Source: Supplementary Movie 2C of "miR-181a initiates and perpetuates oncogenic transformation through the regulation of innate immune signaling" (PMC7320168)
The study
The authors use human fallopian tube secretory epithelial cells (line FT237, immortalized with hTERT, TP53 knockdown and mutant CDK4, but not transformed). They stably overexpress miR-181a (pmiR-181a), a scrambled control (pscram-miR), or miR-181a plus its antagomiR, and test what this does to the cells and their nuclei.

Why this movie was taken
It is part of live imaging of the nucleus in single cells. It shows FT237 pmiR-181a cells expressing SV40-GFP (CellLight Nucleus-GFP, delivered by BacMam), a green reporter of the nucleus; the authors follow nuclear shape and measure GFP brightness in nucleus and cytoplasm. This is the single green-channel view; a companion movie shows a merge, and another pair shows control cells. Imaged on a Leica DMI6000 inverted microscope; the methods state one image every 2 min for 48 h, but the file has only 21 frames, no printed clock and no scale bar, so the exact time span and scale are unknown.

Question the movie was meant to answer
How do the shape of the nucleus and the distribution of the GFP signal between nucleus and cytoplasm behave over time in a miR-181a-overexpressing cell?

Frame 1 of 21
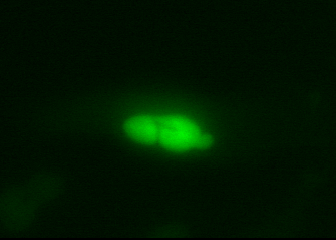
The nucleus of this fallopian tube secretory cell is badly misshapen, but it still holds its reporter, so its envelope is probably sealed for now. GFP carrying an SV40 nuclear localization signal is made in the cytoplasm, and importins carry it through the nuclear pores. The Ran gradient drives this import, and an intact envelope limits leakage back out. A rupture would let GFP spill into the cytoplasm, and resealing would let import gather it back, so the nucleus-to-cytoplasm ratio reports envelope integrity.

The lamina, chromatin and cytoskeletal forces normally keep such a nucleus a smooth oval. Here two large lobes meet at a deep, narrow cleft, apparently still joined along one side, and a small, dimmer bud protrudes from the far end of the larger lobe. The lobes could reflect a folded envelope or faulty chromosome segregation, though two touching nuclei are possible. The bud is either a bleb or an adjoining micronucleus; its dimness may simply mean it is thin.

The weak halo is partly out-of-focus light, so it does not prove leakage. Neighbouring cells are faint, probably because they took up little BacMam or lie out of focus. The experiment asks whether this nucleus, under excess miR-181a, keeps its shape and contents.

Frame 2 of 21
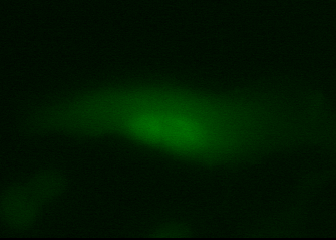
The nucleus has almost certainly ruptured. Within one frame interval most of its reporter has left both lobes, and GFP now fills the elongated cell body out to its tapering ends. Import cannot match such a breach, because small, soluble GFP diffuses through a hole within seconds to minutes. Dilution into the larger cytoplasm would explain why the nucleus dims so much while the cytoplasm gains only modestly. Neighbouring cells keep their brightness, which argues against bleaching or a lamp change; defocus alone would not trace the cell's outline.

Mitotic envelope breakdown looks unlikely, since the cell stays stretched and the two lobes and cleft persist faintly. Their excess signal may be GFP still held on nuclear contents, or incomplete mixing. Both lobes emptied together, which favours one shared interior over two separate nuclei. The bud is no longer distinguishable, so it has emptied or is masked by cytoplasmic GFP. In other cells, lamin-poor blebs are common rupture sites, making it a candidate, but the breach itself is not visible.

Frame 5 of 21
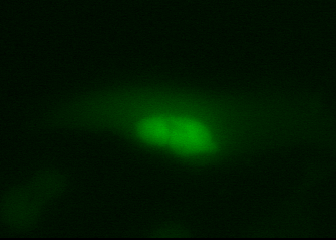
The nucleus is pulling its reporter back in, so the breach has probably resealed, or at least narrowed enough for import to outpace leakage. GFP rises steadily in both lobes while the cytoplasm dims toward the cell's tapering ends. This opposite change points to transfer rather than new GFP synthesis, and neighbouring cells stay about as bright. Loss took one frame interval, but recovery has spanned three and slows toward the end: leakage is free diffusion, whereas import is limited by pores, importins and a rebuilt Ran gradient. In other cells, BAF and ESCRT-III close such holes; neither is labelled here.

Recovery is incomplete, as GFP still lingers in the cytoplasm. The faint excess in the lobes just after rupture may therefore already have been re-import. The cleft persists, so resealing has not corrected the nucleus's shape. A pointed tip has reappeared on the larger lobe where the bud was, and it has refilled too, so it is probably continuous with the lobe, although an import-competent micronucleus remains possible.

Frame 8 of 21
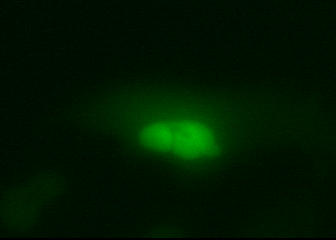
The nucleus is still gathering its reporter back, but more slowly, so its envelope is probably sealed well enough for import to stay ahead of leakage. The lobes brighten by only about 7% over these three intervals, and little more than half of the lost signal has returned. Cytoplasm ahead of the bud still holds clearly more GFP than before rupture, so import has not run out of substrate. A residual leak, or a Ran gradient and import machinery still recovering, could each slow it.

GFP falls much faster in the tapering end behind the smaller lobe than ahead of the bud. The companion transmitted-light view shows why: the cell is thinning and withdrawing that end, so part of the fading there is cytoplasm leaving rather than GFP entering the nucleus.

Repair is restoring compartments, not the smooth oval. The cleft looks sharper, probably because GFP contrast has returned, and the bud again stands out as a dimmer knob on the larger lobe. The GFP-poor streak running from the cleft into this lobe, already there before rupture, is also clear again; it could be an envelope fold or a nucleolus. No second rupture is visible.

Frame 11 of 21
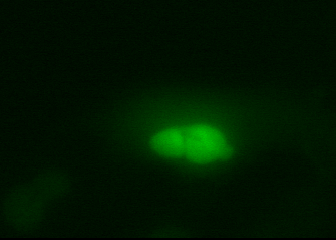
The nucleus keeps importing slowly, so the repair has probably held. The lobes gain another 5-6%, which brings back a little over 60% of the signal lost at rupture, and the cytoplasm ahead of the bud dims slightly but remains above its starting level. A large persistent breach is unlikely, but a small leak opposed by import is still possible.

The cell is meanwhile pulling in its rear. The end behind the smaller lobe has narrowed to a thin strand in the companion transmitted-light view, and GFP disappears from it faster than from the front. This looks like retraction of a trailing end, as in other migrating cells, with the bud on the leading side.

The nucleus shares in this movement. It advances obliquely toward the bud's side, farther than the neighbouring cells shift, and its long axis turns by about four degrees. Actomyosin or microtubules probably move it, though neither is labelled. The bud appears as a rounder knob with a slight neck and the smaller lobe tapers more; the bud could be bulging through a weak lamina, but returning contrast, tilt or focus could also expose it. The cleft persists and no second rupture is visible.

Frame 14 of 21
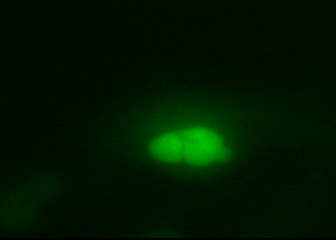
The nucleus is still refilling, which strengthens the case that the repair has lasted. Both lobes brighten by about 7%, so roughly three quarters of the lost signal is back, while GFP ahead of the bud fades further. Import therefore still exceeds any leak, and no plateau has been reached. The haze beside the nucleus hardly changes, because thick perinuclear cytoplasm and out-of-focus nuclear light both contribute to it.

The GFP-poor streak in the larger lobe again reaches toward one end of the cleft. It has kept the same place since before rupture, so it is a lasting feature rather than a result of the breach. Its elongated form suits an envelope fold branching from the cleft, but a nucleolus beside the cleft could look similar.

The bud neither grows nor retracts clearly, so its rounding is not progressing into a visible expansion. The nucleus still advances toward the bud's side relative to its neighbours and turns by another four degrees or so, as the cell's trailing strand becomes hard to see. Cellular forces probably continue to act on it without visibly reopening the envelope.

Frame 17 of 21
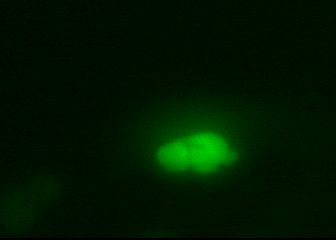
The nucleus goes on gaining reporter through another three intervals, with no second loss of GFP. Both lobes brighten by about 6%, bringing back some 80-85% of the lost signal, and the cytoplasm ahead of the bud dims close to its level before rupture. Import still outruns whatever small leakage remains.

The nucleus is also becoming slightly less elongated: the two lobes together shorten a little while their width is maintained or rises. The cell's rear has now largely withdrawn, so the nucleus may be relaxing as a stretched cell body shortens, although out-of-plane tilt could contribute. A thicker nucleus would also look a little brighter, so not all of this rise need be import.

The nucleus keeps moving obliquely relative to its neighbours and turns by about another five degrees, as expected if cell migration or cytoskeletal pulling carries it along.

The bud stands out slightly more, with a clearer notch on one side of its base, which slow bulging or rotation could produce. The GFP-poor streak stays beside the cleft, and its small changes in sharpness do not separate a fold from a nucleolus. The cleft itself persists, so import competence is returning while the lobed architecture remains.

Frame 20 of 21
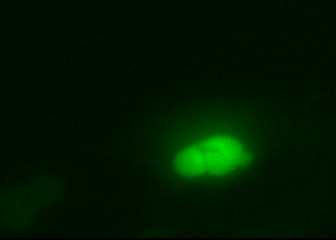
The nucleus has almost refilled, and its envelope still retains the reporter with no second rupture visible. Both lobes brighten by another 7% or so, close to their level before rupture, and GFP ahead of the bud is nearly back to its starting level. The compartment barrier therefore appears to work well at this late stage.

The nucleus now travels about twice as far as in the preceding three intervals. Both lobes and the bud move together toward the bud's side while the neighbours stay almost still, and the turn that has been under way since the early recovery continues by about seven degrees. The smaller lobe swings sideways more than the larger one. Forward displacement after withdrawal of the cell's rear fits migration; unbalanced pulling by actomyosin or microtubule motors could produce the torque, as could reorientation of the whole cell. The coordinated turn suggests that the lobes are mechanically coupled, but tightly apposed nuclei could move this way too.

The smaller lobe looks slightly rounder, perhaps from relaxed tension or out-of-plane tilt. The bud's notch does not deepen, so progressive bulging is not supported. The GFP-poor streak stays in place beside the cleft, as expected of a lasting fold or nucleolus.

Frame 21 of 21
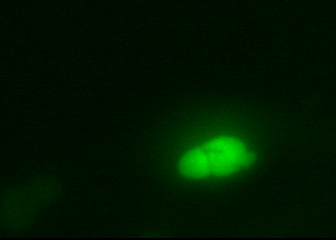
The nucleus ends the movie with its reporter essentially recovered and no second rupture in the frames followed. The lobes brighten slightly again and reach about their level before rupture, and the nuclear outline again holds a little over half of the cell's signal, as it did at the start. Import and retention may now be near balance, but the rise had not visibly stopped. The nucleus moves a little further toward the bud's side and keeps turning at about the same slow pace, so the cell is probably still migrating or repositioning it.

This nucleus therefore lost its barrier abruptly, regained its contents gradually, and ended with the cleft and bud it began with. Its two lobes finish slightly shorter and wider, but not as a smooth oval. Repair of the envelope and restoration of shape are separate here, so the weakness that probably allowed rupture may remain. GFP reports protein mixing only; DNA exposure or damage is not visible. In other cells, rupture can expose chromatin to cytoplasmic nucleases and DNA sensors. Whether miR-181a caused this event requires many cells compared with controls.

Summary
The nucleus keeps its SV40-GFP because importins and the Ran gradient import it while an intact envelope limits leakage. In frame 1 this two-lobed, cleft and budded nucleus holds much of the cell's reporter. By frame 2 its signal has halved and GFP fills the elongated cell body, almost certainly because the envelope ruptured; the cell's total signal stays nearly constant, so the GFP moved rather than vanished. The lobes then refill without a clear plateau: about 45% of the lost signal is back by frame 5, 60% by frame 11, 75% by frame 14 and all of it by frames 20-21. The breach has probably resealed, though repair proteins are unlabelled. The control movie's clock reads 2 min per frame; if that holds here, loss took at most 2 min, half-recovery about 8 min and full recovery nearly 40 min. In other cells, envelope healing takes about 10 min [PMC12669966], so here refilling may have continued long after closure.

Meanwhile the cell withdrew its rear, and the nucleus advanced, turned and became slightly less elongated. The cleft, and a GFP-poor streak in the larger lobe, are present before and after rupture; the streak is a lasting fold or nucleolus.

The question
The movie answers this clearly for GFP distribution in this one cell: retained (frame 1), largely lost to the cytoplasm (frame 2), then regained progressively to the last frame. Only one rupture is seen.

It answers partly for shape. The nucleus is misshapen before rupture and after recovery, with its two lobes together about 9% shorter and 10% wider at the end, which rounding or tilt could explain. Abnormal shape precedes this rupture, but one cell cannot show that it caused it, and the breach site is not visible. The companion control movie shows one smooth oval nucleus keeping its GFP for 18 min with no visible rupture. That contrast is in the expected direction, but one shorter control clip cannot establish the role of miR-181a, and antagomiR cells were not shown in this test.

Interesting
1. The two lobes emptied and refilled together. They probably share one interior across the cleft, giving one breach access to both (moderate confidence; two nuclei sharing a cytoplasm could refill alike, but simultaneous loss would then need two breaches). Photobleaching one lobe and watching the other, with a lamin or membrane marker, would test this.

2. The bud regained GFP and kept its place. It may be a lamin-poor bleb that remains a weak point (low to moderate confidence; an import-competent micronucleus is possible). In mouse fibroblasts, blebs are lasting deformations where rupture recurs [PMC13761373]. Lamin B1 staining and live BAF or cGAS reporters would show whether rupture occurs there, and longer imaging whether it recurs.

3. During refilling (frames 5-21) the nucleus moved by about two thirds of its own length and turned by about 27 degrees, while neighbours stayed nearly still and the cell's rear withdrew. The resealed envelope may tolerate ongoing cytoskeletal force, and the nucleus may round up as the cell shortens (movement certain, force inferred). Imaging actin and microtubules, then inhibiting myosin or disrupting LINC complexes, would test what moves it and whether stretching before retraction promoted rupture.

